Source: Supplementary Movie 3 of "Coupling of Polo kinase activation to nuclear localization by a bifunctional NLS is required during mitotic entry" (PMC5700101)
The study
The authors use Drosophila cultured cells, embryos and flies to ask how the location of Polo, a kinase that controls mitosis and cytokinesis, is regulated during the cell cycle. They compare normal Polo with versions carrying point mutations.

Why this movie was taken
It is the normal (wild-type) reference for films of mutant Polo. It shows a cultured Drosophila D-Mel cell from a stable line expressing wild-type Polo fused to GFP (green, copper-inducible) and RFP-Lamin (red, marks the nuclear lamina and is used to judge the state of the nuclear envelope). Three panels show the same field: left, Polo WT-GFP; middle, RFP-Lamin; right, merge. Spinning disk confocal, one picture every 3 min, 12 frames. The printed clock runs from -27 to 6 min; time 0 is nuclear envelope breakdown, as set by the authors from the RFP-Lamin signal. Scale bar 5 µm.

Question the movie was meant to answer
Where in the cell is Polo at each time, and does its distribution change relative to the state of the nuclear envelope?

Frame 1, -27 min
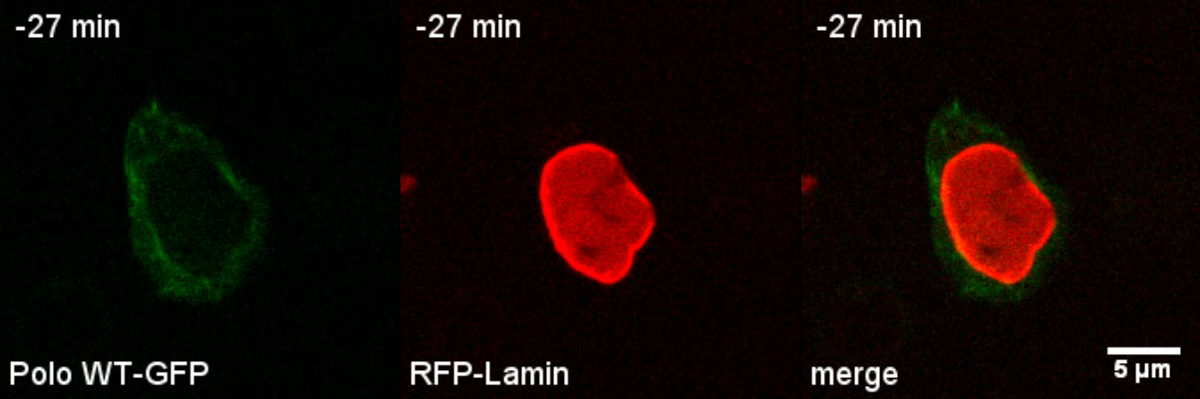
Polo is a mitotic kinase with an N-terminal kinase domain and a C-terminal Polo-box domain, which docks it onto partner proteins. Other work places it at centrosomes, kinetochores and the midbody during division, and on microtubules in interphase (PMC11682627), so its activity depends on where it is held. Before mitosis, the nuclear envelope separates Polo in the cytoplasm from targets on chromatin. Polo-GFP, at roughly 90 kDa, is probably too large to diffuse quickly through nuclear pores, so crossing an intact envelope would need active import. The experiment asks whether Polo enters only once the envelope opens, or beforehand; RFP-Lamin reports the state of that barrier.

Twenty-seven minutes before breakdown, this cell still keeps its two compartments separate, probably in late G2. Lamin forms a rim around a large, slightly indented nucleus, with a weaker pool inside, consistent with a lamina that is still assembled; the rim is thin along one short stretch of a flank, but Polo is not spreading in there. Polo is mostly cytoplasmic: the nuclear interior carries only about a third of the cytoplasmic signal, some of it perhaps out-of-focus light, while the surrounding cytoplasm carries an uneven, partly fibrous signal, stronger in places near the nucleus. The fibrous pattern may reflect Polo on microtubules, since Map205 is known to hold it there in interphase, but no microtubule marker is present to test this. No distinct centrosomal or kinetochore foci are visible.

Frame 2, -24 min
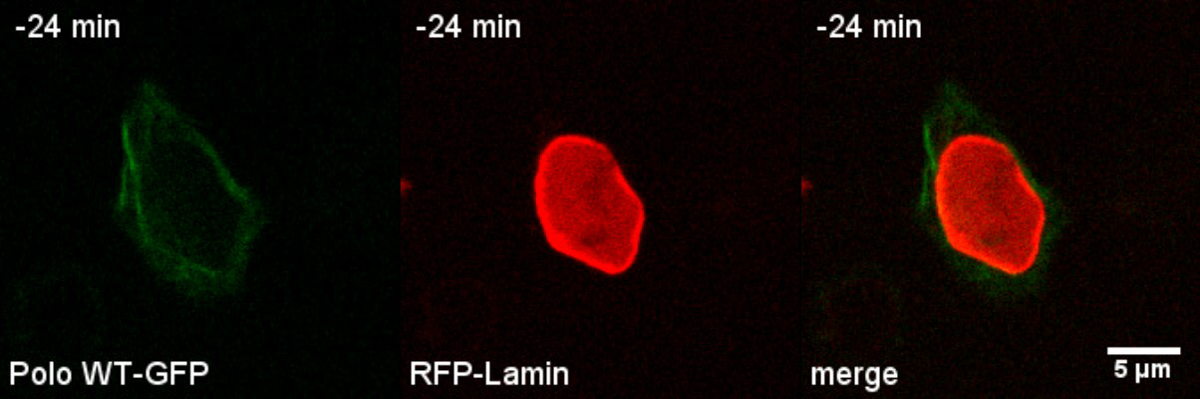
The cell still keeps Polo out of its nucleus, and the lamina is still assembled: Lamin encloses the nucleus in an unbroken rim, and the Polo signal inside remains well below that of the surrounding cytoplasm. Neither Polo import nor loss of the barrier is detectable yet.

Within the cytoplasm, Polo now lies along clearer long, thin fibres, which run beside one flank of the nucleus and into the tapered end of the cell. Their length and curvature make the microtubule reading more likely. In other work, Map205 holds Polo on interphase microtubules, which would keep a reserve of the kinase away from its mitotic targets; whether Map205 does so here is not tested. A small change of focus could also have brought existing fibres into view, so this need not mean new binding.

The nucleus has lost a small notch in its outline, probably through slight turning or shifting forces from the cytoskeleton, as the lamina shows no gap there.

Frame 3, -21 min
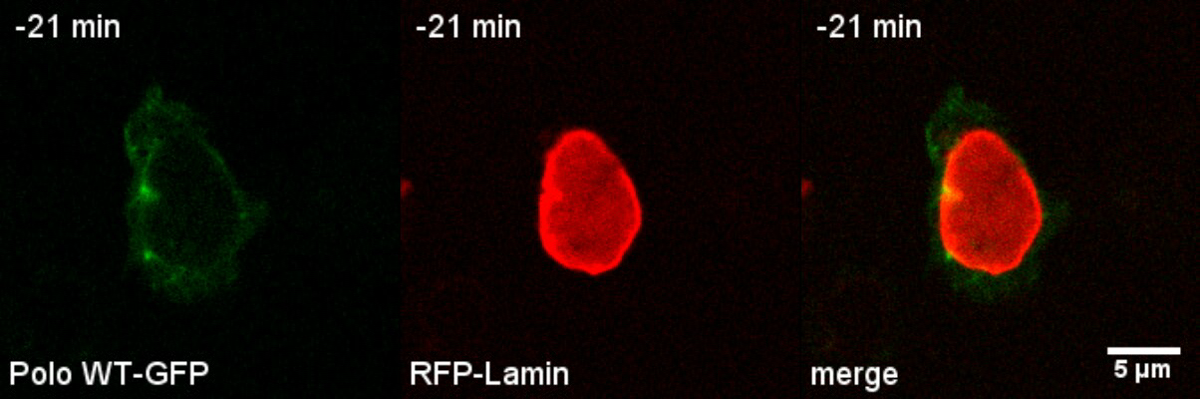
Polo is probably moving from its interphase microtubule store to the centrosomes as the cell begins preparing for mitosis. The long Polo-bearing fibres beside the nucleus have largely gone from this plane, and two compact Polo foci now sit on that same flank, against the nuclear edge and about 4-5 µm apart. Two foci on the cytoplasmic side fit a pair of separating centrosomes better than kinetochores, though no centrosome marker confirms this. In other Drosophila work, Polo there promotes recruitment of pericentriolar material, raising microtubule nucleation for the spindle. Release from Map205 could free Polo for this, but a change of focus could also hide fibres and reveal foci.

The lamina remains continuous but folds inward at one focus, probably under force from centrosomal microtubules and their motors. Polo inside the nucleus is still below the cytoplasmic level, so redistribution within the cytoplasm appears to come before any nuclear entry.

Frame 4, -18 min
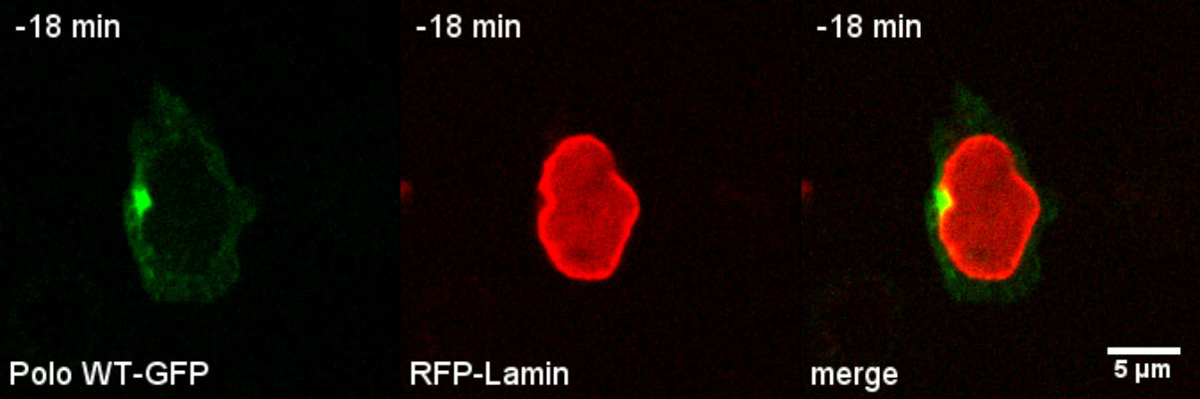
Polo is concentrating at one site on the nuclear surface, most likely a maturing centrosome. The upper focus has become much brighter and larger, over 1 µm across, and sits in a deeper pocket of the lamina. Other work shows that Polo phosphorylates centrosomal scaffold proteins such as Centrosomin, so the pericentriolar material expands and can hold more Polo; that feedback would fit growth within 3 min, although better focus on this site could add to it.

The lower focus is no longer visible. It may have left the plane or joined the upper one, so the earlier reading of two separating centrosomes is now less secure.

Lamin still lines the pocket without a clear gap, so the envelope is probably being pushed in rather than opened, perhaps by microtubules and dynein. The opposite flank has also buckled inward, away from any Polo focus, so forces on the nucleus are not confined to this site. Nuclear Polo remains low, with no clear entry yet.

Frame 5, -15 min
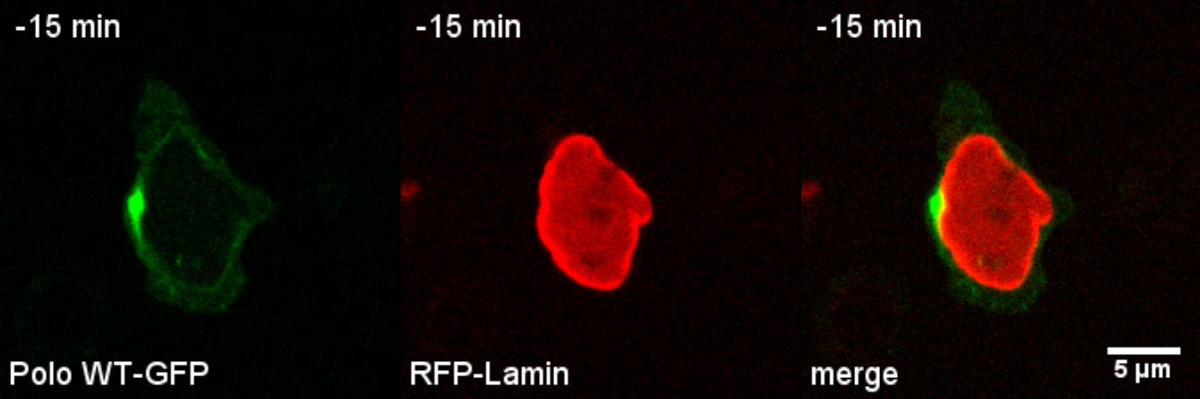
The cell is still holding Polo largely outside its nucleus, but the first hint of Polo within appears: a faint speck or two in the lower nucleus, close to a Lamin-poor patch that may be nucleolus or condensed chromatin. These could be early centromere binding, as *Drosophila* centromeres often cluster near nucleoli, or cytoplasmic Polo in a fold of the envelope. They are too weak to count as entry unless they persist, and overall nuclear Polo remains low.

Polo at the presumed centrosome stays strong but now stretches along the nuclear surface, which could reflect two centrosomes lying close together or a single one seen differently. The lamina pocket there has nearly flattened, so the inward push was reversible rather than the start of rupture. Polo also traces the nuclear edge more evenly, perhaps on the envelope or on microtubules hugging it.

The opposite flank has bulged into a small hooked lobe, still bounded by Lamin, so nuclear shape is changing while the lamina remains assembled.

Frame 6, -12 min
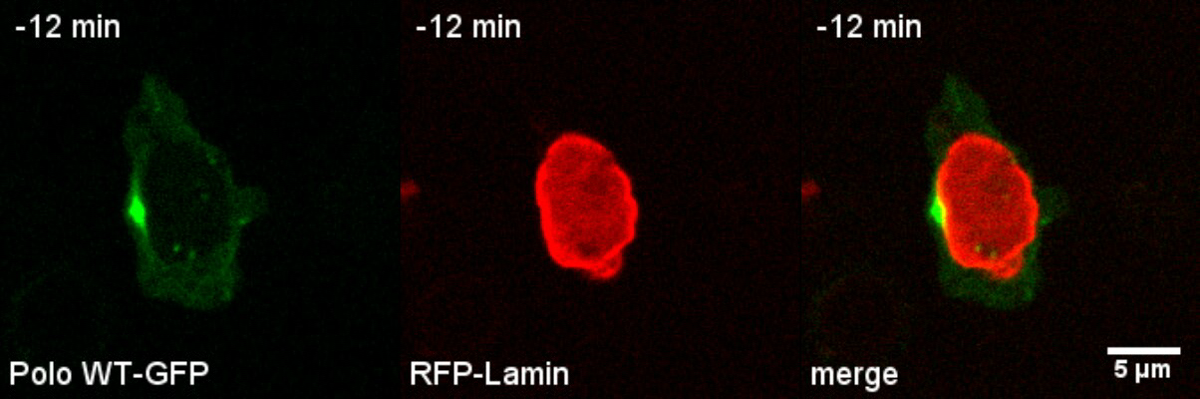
Polo is now probably inside the nucleus while the envelope is still assembled. The faint specks in the lower nucleus have persisted and sharpened into two distinct foci beside the Lamin-poor patch, and a weaker one appears toward the opposite flank. Lamin still forms a rim without a clear gap, so general envelope rupture is unlikely to have let Polo in.

The foci are probably centromeres or assembling kinetochores, although no marker confirms this. The surrounding nucleoplasm remains dark, still about a third of the cytoplasmic level, which suggests that a small amount of imported Polo is captured quickly by docking sites rather than accumulating freely. In other *Drosophila* cultured cells, Polo reaches centromeres in prophase before the chromosomal passenger complex concentrates there; INCENP and Aurora B then activate Polo at centromeres but are not needed to bring it to kinetochores (PMC3265468). Polo in envelope folds is now a weaker explanation, especially for foci well inside the rim.

The presumed centrosome keeps its strong Polo signal, so the kinase serves both sites at once. The nucleus has become more oval, and its side lobe has been replaced by a small Lamin-bounded bleb at the lower end.

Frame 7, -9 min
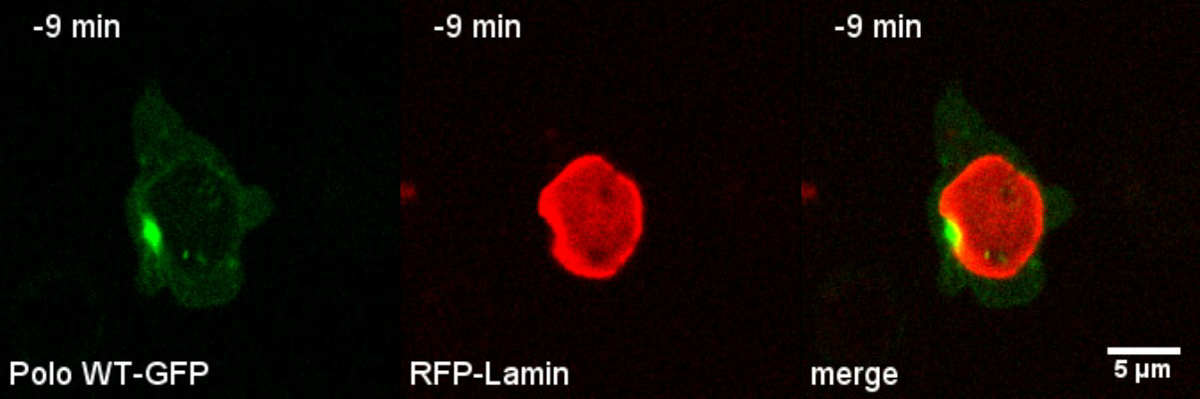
Polo has begun to accumulate in the nucleoplasm itself, not only at docking sites, while the lamina is still assembled. Between the foci its level has risen from about a third to roughly half of the cytoplasmic level, although the cytoplasm is no dimmer. The Lamin rim shows only a shallow notch and Lamin has not appeared outside it, so there is no sign of a general leak, and import now probably outpaces capture at the foci.

At least two foci persist in the lower nucleus, and several weak ones lie near the opposite flank. Both groups lie at or beside Lamin-poor patches, the second now clearer, which fits centromeres attached to condensing chromatin that excludes Lamin, although nucleoli could also leave such gaps. Their persistence favours stable docking over chance specks.

The presumed centrosome again sits in a Lamin-lined pocket, with Lamin appearing thick around it. The envelope therefore yields repeatedly at this site, probably to microtubules and dynein. Its elongated shape could hide two centrosomes. The nucleus has shortened from about 10 to 8.5 µm, and its bleb is gone from this plane, while the cell edge has formed rounder lobes, perhaps as cortical tension begins to change.

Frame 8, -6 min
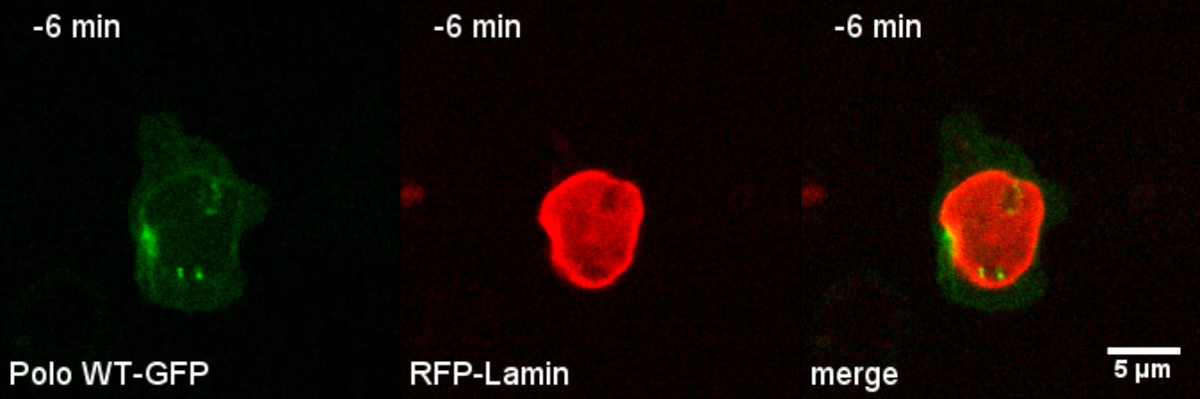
Polo is now entering the nucleus faster than docking sites can hold it: between the foci it has nearly reached the cytoplasmic level, up from about half of it 3 min earlier, with the lamina still assembled. The nucleus has kept its size in this plane, so shrinkage does not explain the rise. Import across the envelope is the simpler reading, because Lamin still forms an unbroken rim and remains inside, although this cannot exclude early loosening of the nuclear pores.

The presumed centromeres or kinetochores also load more Polo. The two foci in the lower nucleus are brighter and still paired beside their Lamin-poor patch, and the weak group near the opposite flank has become a short string of foci along the edge of the other, now larger patch. Two clusters strengthening together fit docking sites that keep capturing imported Polo, perhaps as Cdk1 and Polo itself create more phosphorylated binding sites.

Polo at the presumed centrosome is dimmer and more drawn out, and the pocket is shallower; the centrosome may have partly left the plane, so this need not mean Polo has moved from there into the nucleus. The tapered cell end has shortened, consistent with early mitotic rounding.

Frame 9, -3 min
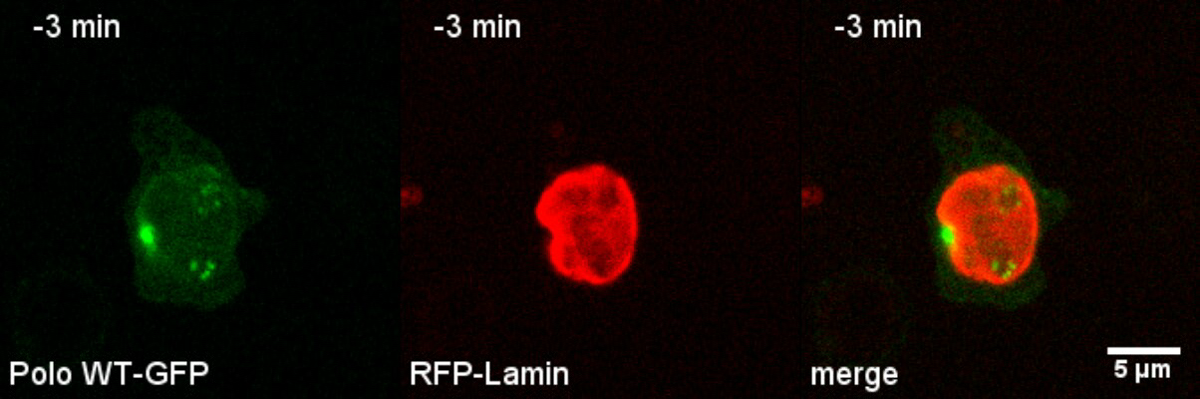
Polo now concentrates in the nucleus before the lamina comes apart. Between the foci the nucleoplasm has risen to about one and a half to two times the cytoplasmic level, while the cytoplasm has dimmed and the nucleus has kept its size. Lamin still encloses the nucleus without a clear gap, and at most a trace has appeared outside. Active import through a nuclear localisation signal in Polo would explain this, with binding inside helping to hold it. Pore loosening alone would only even out the two sides, but loosening combined with binding sites inside could also produce an excess, so the level by itself does not prove import.

Both nuclear clusters now contain more foci, about three in the lower one, one of them elongated, and five or more in the upper, as expected if more centromeres or kinetochores are loading Polo or coming into focus. Lamin-poor patches have multiplied across the interior, fitting further chromatin condensation.

Polo at the presumed centrosome is compact and bright again, so its dimming at -6 min was not lasting loss to the nucleus. The lamina is deeply indented there, probably under microtubule and dynein force that could later help tear it.

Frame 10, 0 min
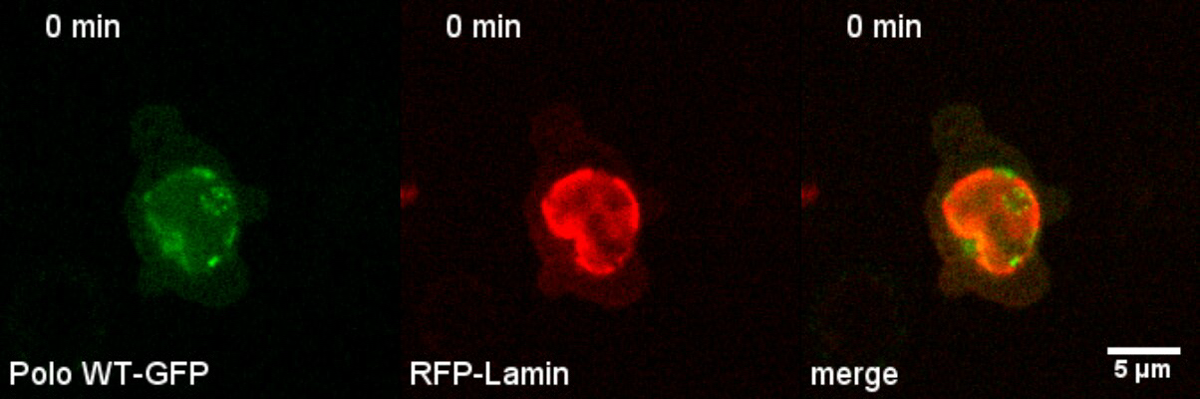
The nuclear barrier is now failing: Lamin has appeared throughout the cytoplasm, so lamina subunits are probably being released and escaping through an envelope that has become permeable. Much of the rim persists, but it is thinned or interrupted at the top and along the lower side opposite the pocket. In other work, Cdk1 and other mitotic kinases drive lamin and pore disassembly, and *Drosophila* envelope membranes partly survive into mitosis (PMC6003134).

Polo nevertheless keeps accumulating in the nuclear region, reaching about two and a half to three times the cytoplasmic level, although free exchange should tend to even it out. Binding inside or residual membrane may retain it. Polo foci now ring the upper Lamin-poor patch, fitting presumed kinetochores.

Polo also forms patches at the rim gaps. The lower one lies where the lower cluster of foci was, so it may be those presumed kinetochores drawn together; the top one could be a second centrosome or Polo on envelope remnants. The original centrosomal focus has dimmed, perhaps through focus, while Lamin stays thick in its deepened pocket; the idea that force there starts the tearing is therefore weakened.

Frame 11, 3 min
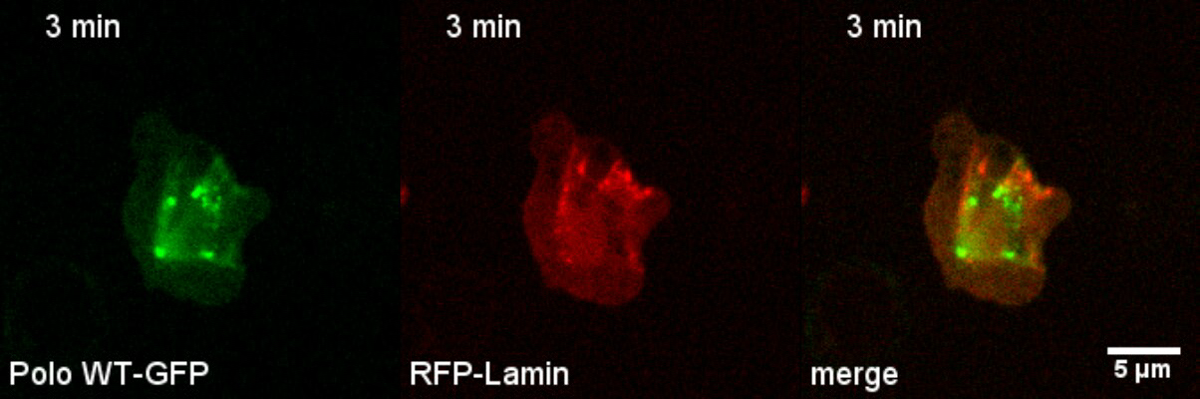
The lamina has now largely disassembled, so most of the barrier seen at 0 min was lost within 3 min. Lamin remains as short strips and clumps, mainly on the upper and flank sides, while the rest is spread through the cytoplasm. The thick pocket lining is gone too, so it only delayed disassembly there.

Polo nevertheless stays richer in the former nuclear region, which now has nearly straight edges, and diffuse Lamin is also somewhat higher there. Incomplete mixing would explain this less easily after 3 min. In other *Drosophila* work, membranes around the spindle help retain proteins, and here they may be stretched by microtubules; Polo lining two edges could be on either.

Polo is also concentrated in brighter foci. The upper cluster fits kinetochores loading more Polo. A compact focus at one corner, near the former pocket, is probably the original centrosome; the others could be centrosomes or kinetochores. No bipolar spindle can be identified yet.

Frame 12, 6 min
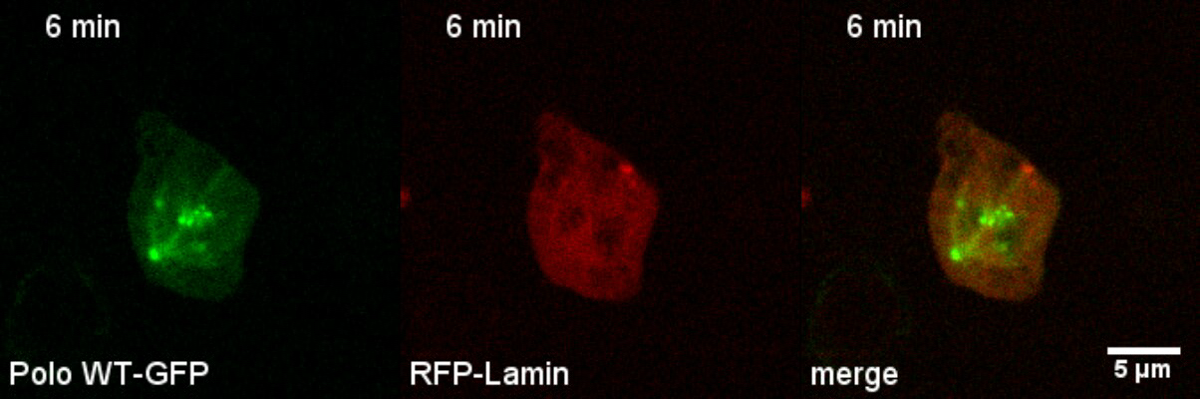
The cell is now in mitosis with its lamina almost gone, probably beginning to build its spindle. Lamin is spread through the cell, with one bright remnant at the cortex. Two Lamin-poor patches near the centre are probably condensed chromosomes, although equally Lamin-poor spots at the periphery, probably organelles, show that such patches are not specific to chromatin.

Polo is still about twice as concentrated in the central region as in the outer cytoplasm, slightly less than 3 min earlier, and most of the region's straight edges have softened. Whatever retains it there, binding or surviving membrane, has therefore outlasted most of the lamina. In S2 cells, discontinuous membranes do surround the early spindle (PMC6003134).

Within that region Polo is strongest at specific sites. The upper cluster, probably kinetochores, has moved about 1.6 µm toward the cell centre, beside the Lamin-poor patches. A faint Polo band joins it to the corner focus, which strengthens the centrosome reading and suggests microtubules capturing chromosomes. A fainter line runs on toward the Lamin remnant, but no second pole is clear. The other foci have dimmed or left focus. The smoother cell outline fits mitotic rounding.

Across the movie, wild-type Polo reached presumed centromeres by about -12 min, matched the cytoplasmic level in the nucleoplasm by about -6 min and exceeded it by -3 min, before visible lamina breakdown. This favours regulated import, though early pore loosening remains possible.

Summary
Polo acts where it is docked, and the nuclear envelope limits which targets it can reach. At -27 and -24 min this cell kept Polo in the cytoplasm, partly along fibres that were probably microtubules, around a nucleus with an assembled lamina. From -21 min Polo gathered at the nuclear surface, and by -18 min it formed a strong focus, probably a maturing centrosome, in a lamina pocket that flattened and re-formed. Foci inside the nucleus were first hinted at -15 min, became convincing by -12 min and multiplied by -3 min, probably as centromeres or kinetochores captured Polo. The nucleoplasm held about a third of the cytoplasmic level until -12 min, roughly half at -9 min and nearly the same at -6 min. It reached one and a half to two times the cytoplasmic level at -3 min, with the lamina still enclosing it. Lamin escaped into the cytoplasm at 0 min, and little rim remained by 3 min, yet Polo stayed at least twice as concentrated in the former nuclear region through 6 min. By then it was strongest at presumed kinetochores and a presumed centrosome, joined by a faint band that was probably spindle microtubules.

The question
Wild-type Polo moves from the cytoplasm to the nuclear surface, then into the nucleus before the lamina visibly breaks down, and finally onto mitotic structures. The movie answers the timing clearly for this one cell: internal foci from -12 min and a nucleoplasm that fills steadily from -9 to -3 min all lie within a continuous Lamin rim, whereas Lamin clearly disperses only from 0 min. It answers the mechanism only partly, because Lamin does not report pore permeability and 3-min sampling could miss brief openings. Companion films of single cells from the same study strengthen the import reading. Polo T182A stays largely out of the nucleus until -3 min and is inside at 0 min. Polo T182D exceeds the cytoplasmic level some 45 min before breakdown. In a cell with wild-type Polo-RFP, GFP-Cdc25 is still kept out of the nucleus at -6 and -3 min while Polo is inside. Entry therefore depends on the state of Polo, not only on the barrier. The identities of the foci remain unconfirmed.

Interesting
First, Polo docked at internal foci at least one frame, about 3 min, before the nucleoplasm began to fill. Presumed centromeres may capture the first imported molecules, with bulk import outpacing them later. I am moderately sure of the order. Filming in 3D with a centromere marker and an inert nuclear-exclusion reporter would test this and detect pore leakage.

Second, the nucleus indented repeatedly beside the presumed centrosome, yet the lamina there stayed thick at 0 min while gaps opened elsewhere. Microtubule force may shape the nucleus without starting the tearing here. The indentation is clear, but the cause is a guess; centrosome and microtubule markers, with colchicine or dynein depletion, would test it.

Third, Polo stayed enriched in the former nuclear region at 3 and 6 min, after most of the lamina had gone. T182A, which did not enter beforehand, also became concentrated there once Lamin escaped, so prior import is not needed for this enrichment. In other Drosophila work, proteins such as Mad2 stay in this space after the envelope is first fenestrated, and surviving membranes have been suggested to confine them (PMC6003134). The persistence is clear, the cause a guess; a membrane marker, an inert GFP control and photobleaching would separate retention from binding.

